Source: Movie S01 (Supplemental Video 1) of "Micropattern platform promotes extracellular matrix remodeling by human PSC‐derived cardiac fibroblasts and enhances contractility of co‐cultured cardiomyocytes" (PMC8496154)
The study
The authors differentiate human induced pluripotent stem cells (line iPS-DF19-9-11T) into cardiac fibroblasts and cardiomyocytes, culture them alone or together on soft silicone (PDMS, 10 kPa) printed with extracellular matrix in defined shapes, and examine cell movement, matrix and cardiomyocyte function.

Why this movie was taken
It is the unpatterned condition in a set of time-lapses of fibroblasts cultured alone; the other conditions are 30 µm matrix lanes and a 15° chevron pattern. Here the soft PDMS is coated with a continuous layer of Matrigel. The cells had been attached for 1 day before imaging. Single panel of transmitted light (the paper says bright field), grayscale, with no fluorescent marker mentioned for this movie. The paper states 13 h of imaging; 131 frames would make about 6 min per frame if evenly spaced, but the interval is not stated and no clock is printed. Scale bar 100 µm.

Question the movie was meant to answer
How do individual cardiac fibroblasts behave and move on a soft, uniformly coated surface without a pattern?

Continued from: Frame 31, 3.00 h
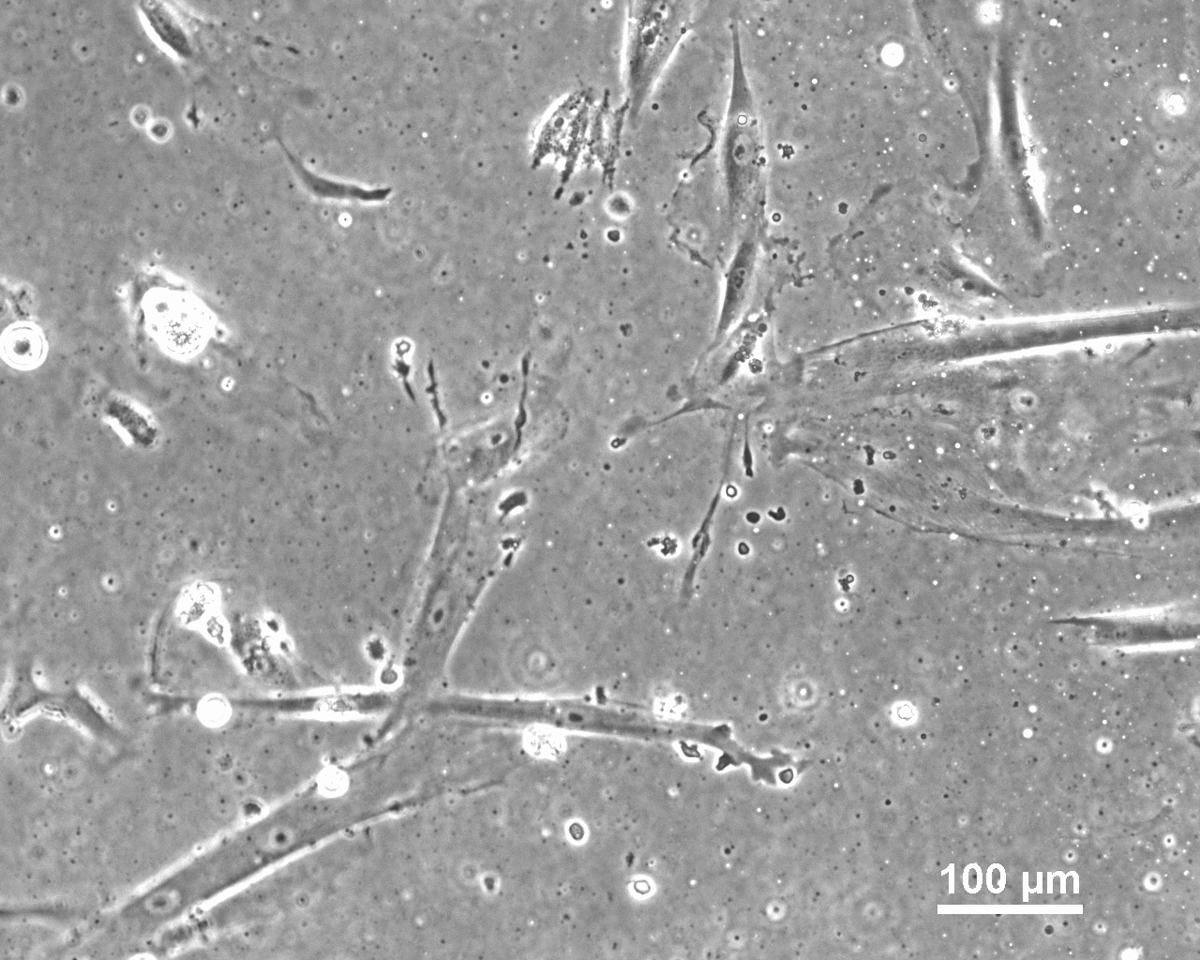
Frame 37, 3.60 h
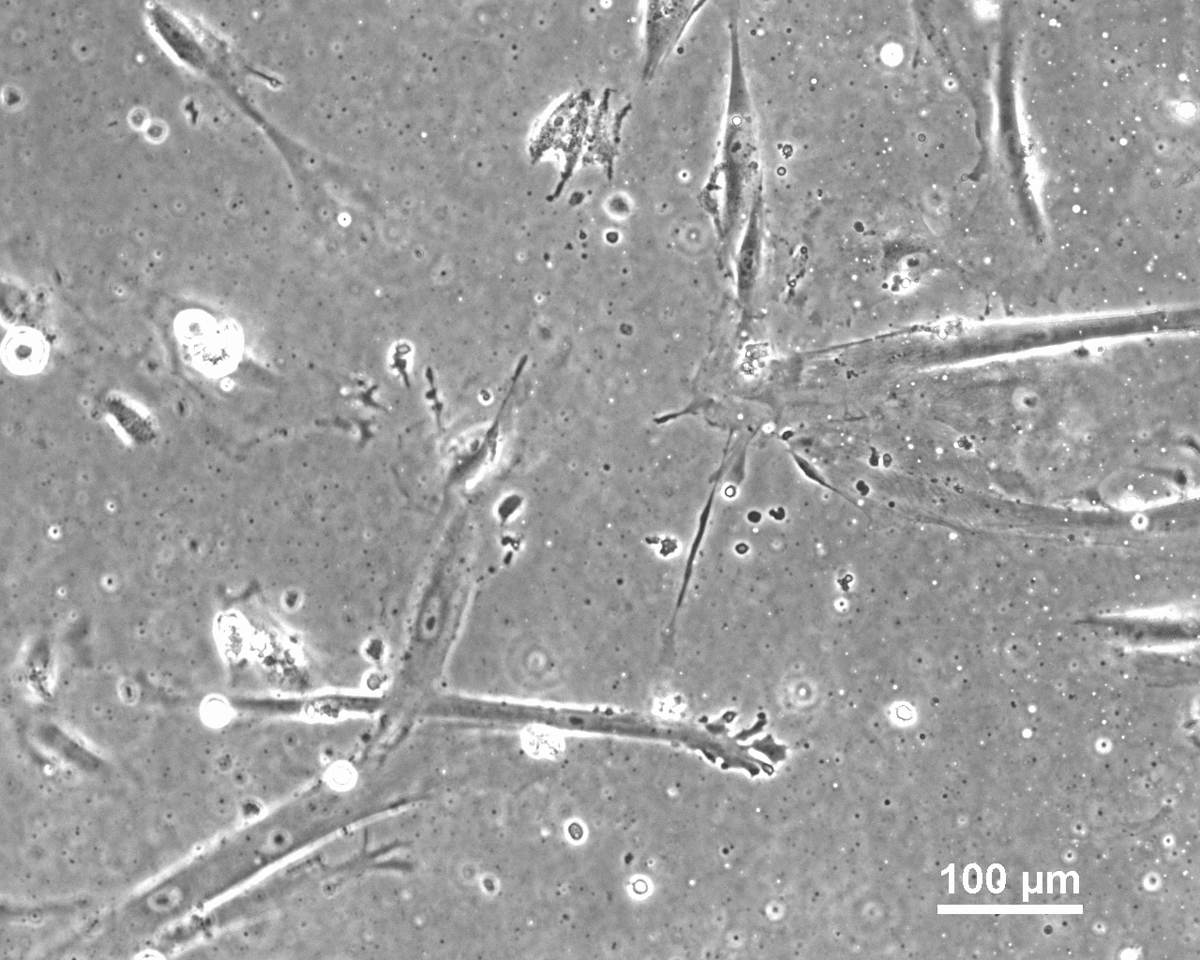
The two daughter cells are pulling apart. One stretched to about 120 µm while still joined to the other, then the broad connection gave way between 3.3 and 3.4 h and it recoiled to about 50 µm. Their bodies now lie roughly 55 µm apart. Opposed crawling that strains the last link, released like a tail, would explain this.

Other fibroblasts continue to probe quickly while most bodies barely travel. The crossing cell, from here on the horizontal cell, fanned out, split into fingers by 3.5 h and collapsed into beaded ruffles, with no net gain at its tip and its nucleus in place. Its opposite end pulled in by about 40 µm, leaving a small dark piece nearby that may be shed tail.

The upper-left cell's isolated piece shrank by about 3.2 h and was gone by 3.3 h, and a continuous process then grew along the same path. This weakens my fragment reading: the piece may have been a ruffle on a thin, still-connected process.

The spindle beneath the bright round cells at the left is also spreading. After a narrow process collapsed, wandering flecks outlined a faint margin about 100 µm away, suggesting a very thin lamella. In the centre, the downward process lengthened by up to 40 µm and smoothed into a taut strand.

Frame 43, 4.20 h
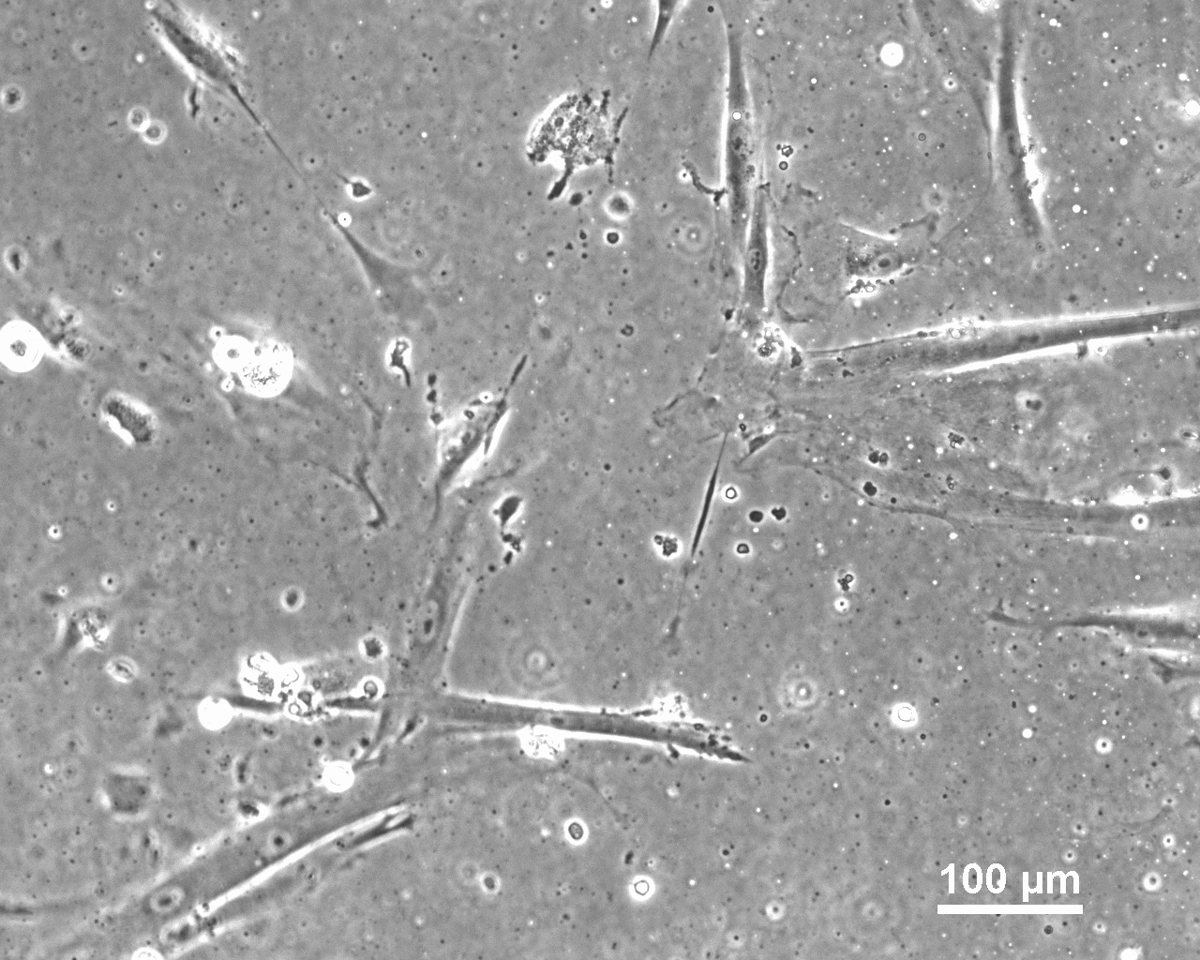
The fibroblasts are spreading thin lamellae ahead of slower bodies, and in some the body is now catching up. The spindle under the bright round cells at the left has advanced roughly 35 µm behind the wandering margin I guessed was a thin lamella, which supports that reading. At upper left, the process now ends in a triangular fan some 60 µm farther out, with a very thin thread running back toward its body. Its tip can evidently crawl while the neck thins.

Beside the paired spindles, a compact granular cell put out a ruffled margin again from about 3.7 h, after an earlier arc that had withdrawn by 3.4 h, and flattened until a nucleus showed; it is a living cell.

The daughters have doubled their separation to about 120 µm, each moving its own way. A fine strand still ran between them until about 4.0 h, perhaps a last bridge or a retraction fibre, and it is no longer visible; they now behave as independent cells. Meanwhile the horizontal cell's fingers collapsed within 6–12 min into a point, which then slipped back slightly: another failed probe.

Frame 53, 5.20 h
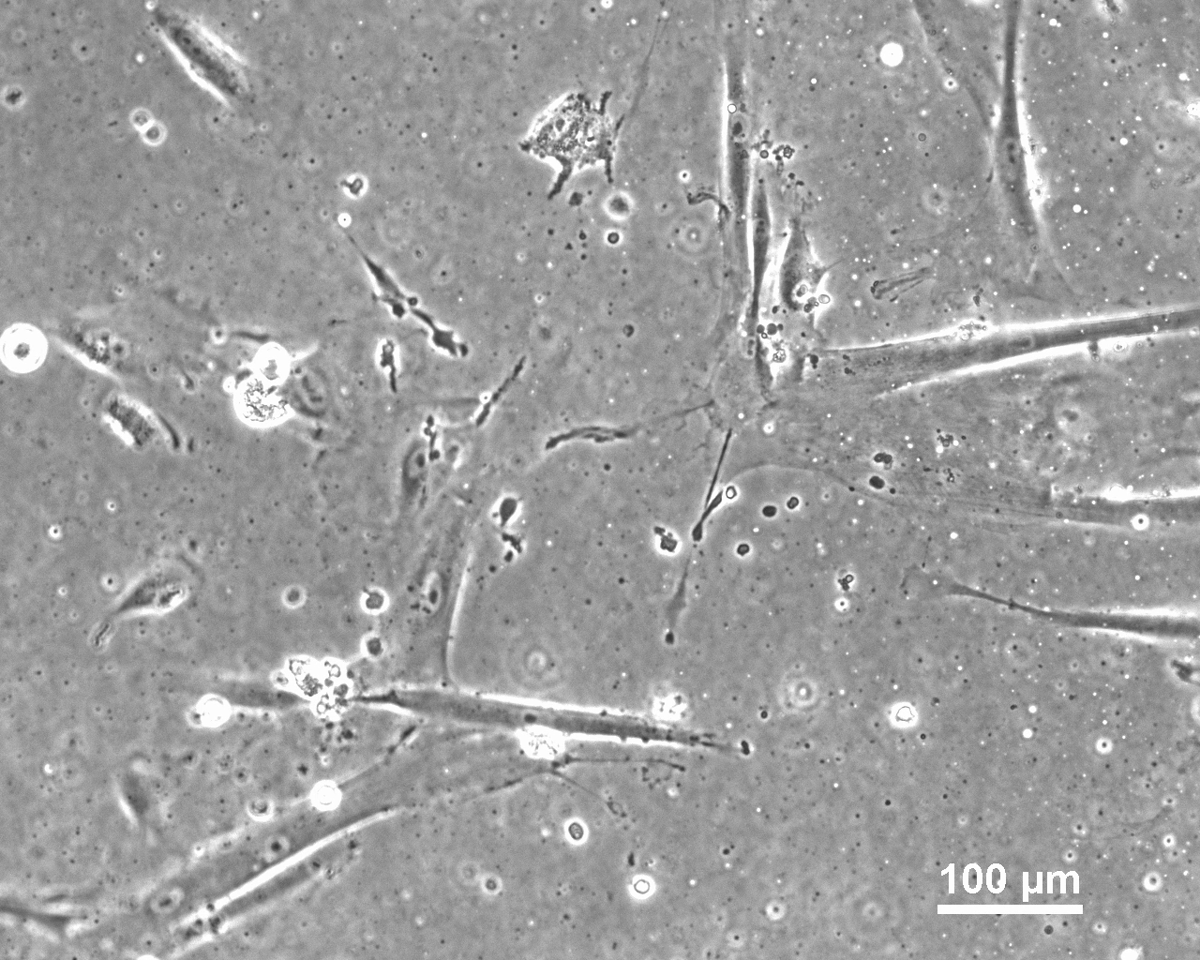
The fibroblasts are turning thin lamellae into narrow cords, and one may have lost part of its front. At upper left, the thread between body and fan could no longer be followed across its middle from about 4.4 h, with faint stubs until about 4.8 h; the body then blunted and stayed, while the fan condensed into a beaded strand roughly 100 µm away. Severing now looks likely, though a hidden tether or a small separate cell remains possible.

In the centre, a broad faint sheet pushed out from about 4.4 h and narrowed into a dark process about 100 µm long, as expected if actin and myosin bundle a poorly anchored lamella.

Bodies are moving too. The newly spread cell beside the paired spindles shifted some 50 µm toward them and elongated alongside, perhaps guided by contact, leaving a dark remnant. The forked cell's nucleus, still until 4.8 h, moved about 20 µm toward its arms by 5.2 h. The granular cell above it flattened, revealing its nucleus. At left, an arc-shaped margin ahead of the bright spheres advanced, then collapsed; a flatter body shows beside the spheres, which may simply be riding on it. The daughter nearer the horizontal cell's end crept farther in as a spindle.

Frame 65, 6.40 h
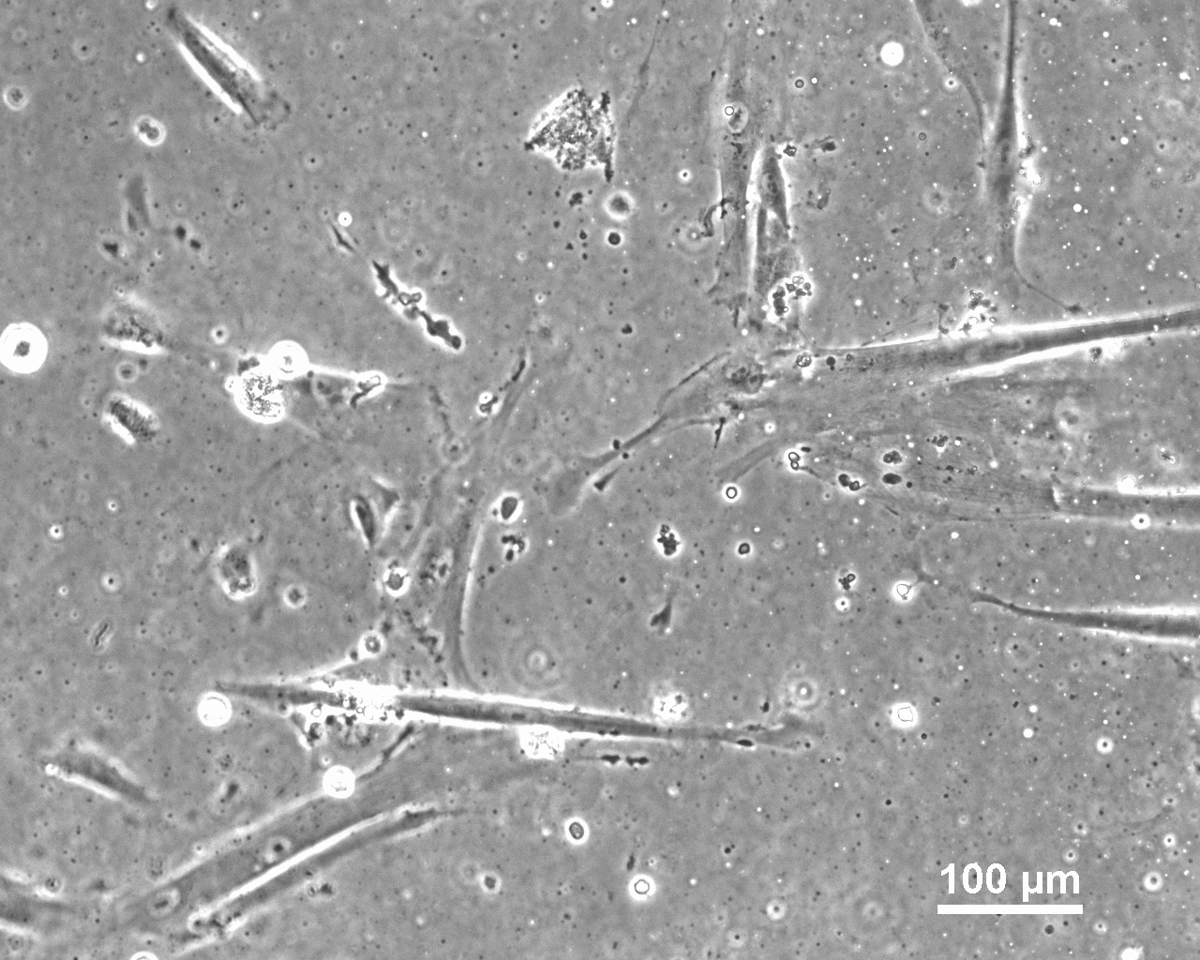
The fibroblasts are reinvesting in new fronts as old ones fail, still without a shared direction. At upper left, the body regrew a process along its former path from about 5.4 h; by 5.9 h it had narrowed to a taut cord whose small fan lay beside the beaded strand. Within about 6 min the cord parted: the near part recoiled to the body and a distal piece stayed behind next to the strand. This second apparent break at the same place makes severing more plausible, although a tether too thin to see could remain. The cell may be following residual adhesions or matrix.

In the centre, the downward process withdrew by about 5.8 h, while a separate leftward arm thickened. A nucleus now shows at its base, and it ends about 150 µm away in a broad fan, suggesting that one front replaced the other, if both belong to the same cell.

The daughter to the left of the forked cell moved about 60 µm farther in. Its sister at the lower left spread, contracted by 5.8 h, then became a spindle. Under the bright spheres on the horizontal cell, webbed edges appeared, probably another cell spreading and carrying them.

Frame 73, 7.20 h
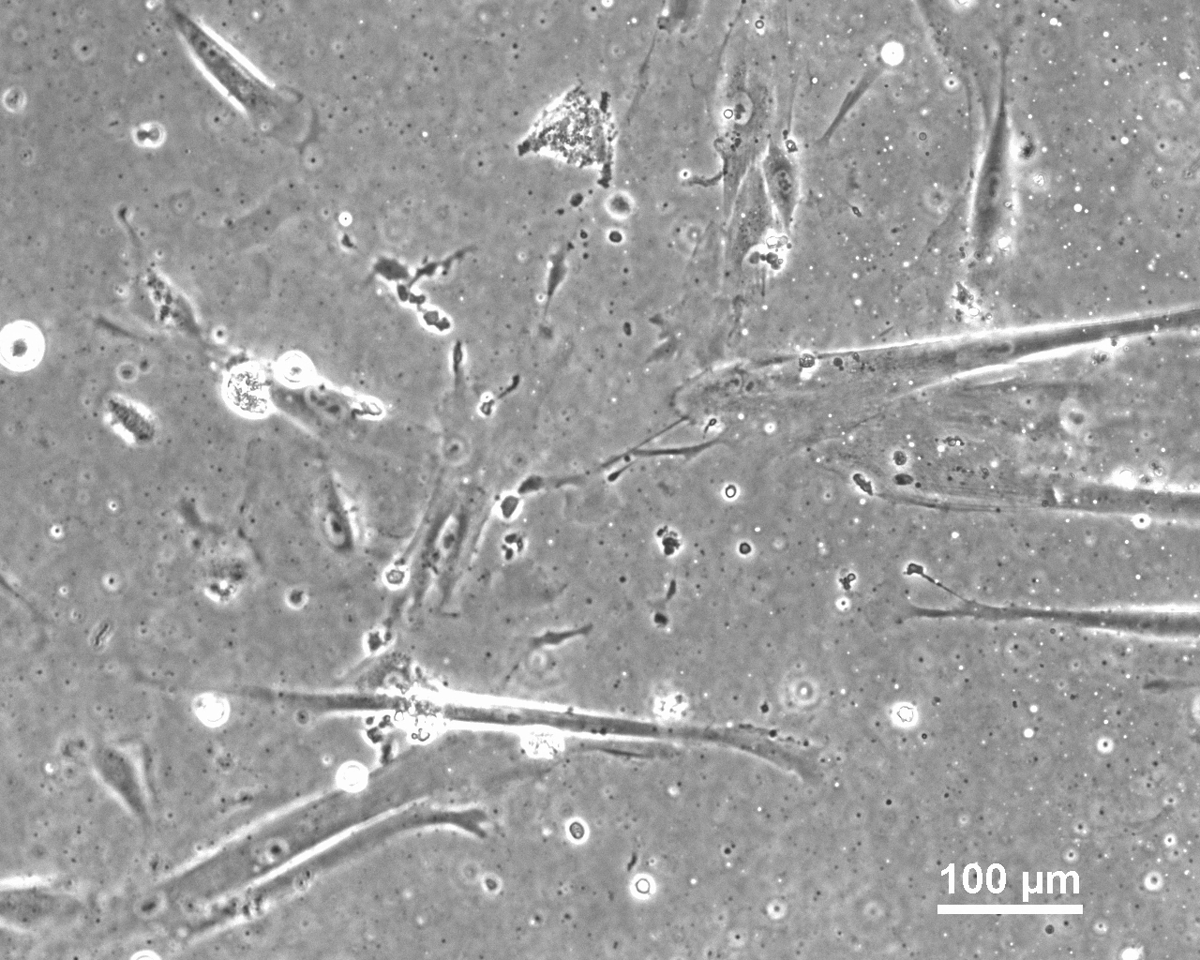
The fibroblasts are still testing fronts and abandoning them. In the centre, the leftward arm I described as the replacement front did not last: its fan persisted until about 6.9 h, then condensed, leaving a beaded thread toward the forked cell while the body near the nucleus broadened to a blunt edge. Loss of adhesion followed by actomyosin bundling would explain this.

The compact cell left of the forked cell spread between 6.5 and 6.7 h until dark bars marked a margin roughly 50–60 µm away, then withdrew by 7.1 h, further support for nearly invisible lamellae. The forked cell's long lower arm was lost between 6.5 and 6.7 h, leaving its nucleus clearer among shorter processes.

The bright spheres moved about 45 µm along the horizontal cell, consistent with transport by a cell beneath, while that cell's tip ruffled, collapsed and fanned out again. The upper-left strand has branched without a visible body connection, which favours an active fragment or separate small cell.

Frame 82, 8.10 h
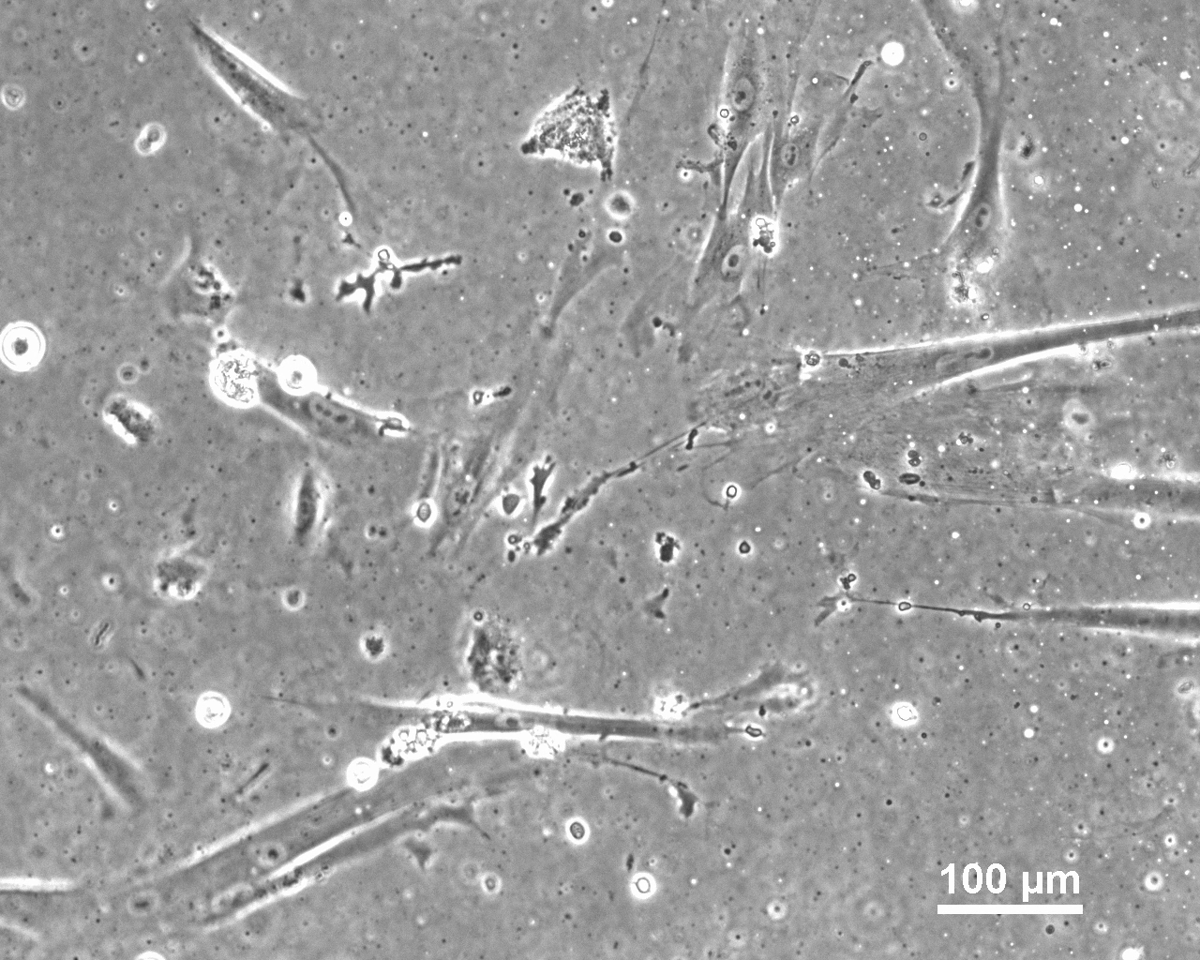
The forked fibroblast has committed, for now, to moving away from the horizontal cell. Its lower end held until 7.6 h and was gone by 7.8 h; nucleus and attached granule shifted roughly 30 µm as faint streaks lengthened toward a fan on the far side. An established front probably raised tension until the rear adhesions failed, although that fan could be a separate cell.

The granular cell beside the horizontal one detached, compacted and moved about 65 µm, but the bright spheres stayed behind. My idea that it was carrying them is therefore weakened. The horizontal cell is drawing in at both ends without yet freeing its left tail: the thick part of that tail withdrew by some 30–40 µm and left a thin thread still stretched along its old line, while the opposite tip slipped back about 40 µm as a new ruffled fan opened beside it.

In the centre, the leftward arm withdrew by 7.4 h, then regrew and thickened into a beaded cord, so it was not abandoned. At upper left, the body again extended a process toward the isolated strand, perhaps following matrix or adhesion remnants; a gap remains.

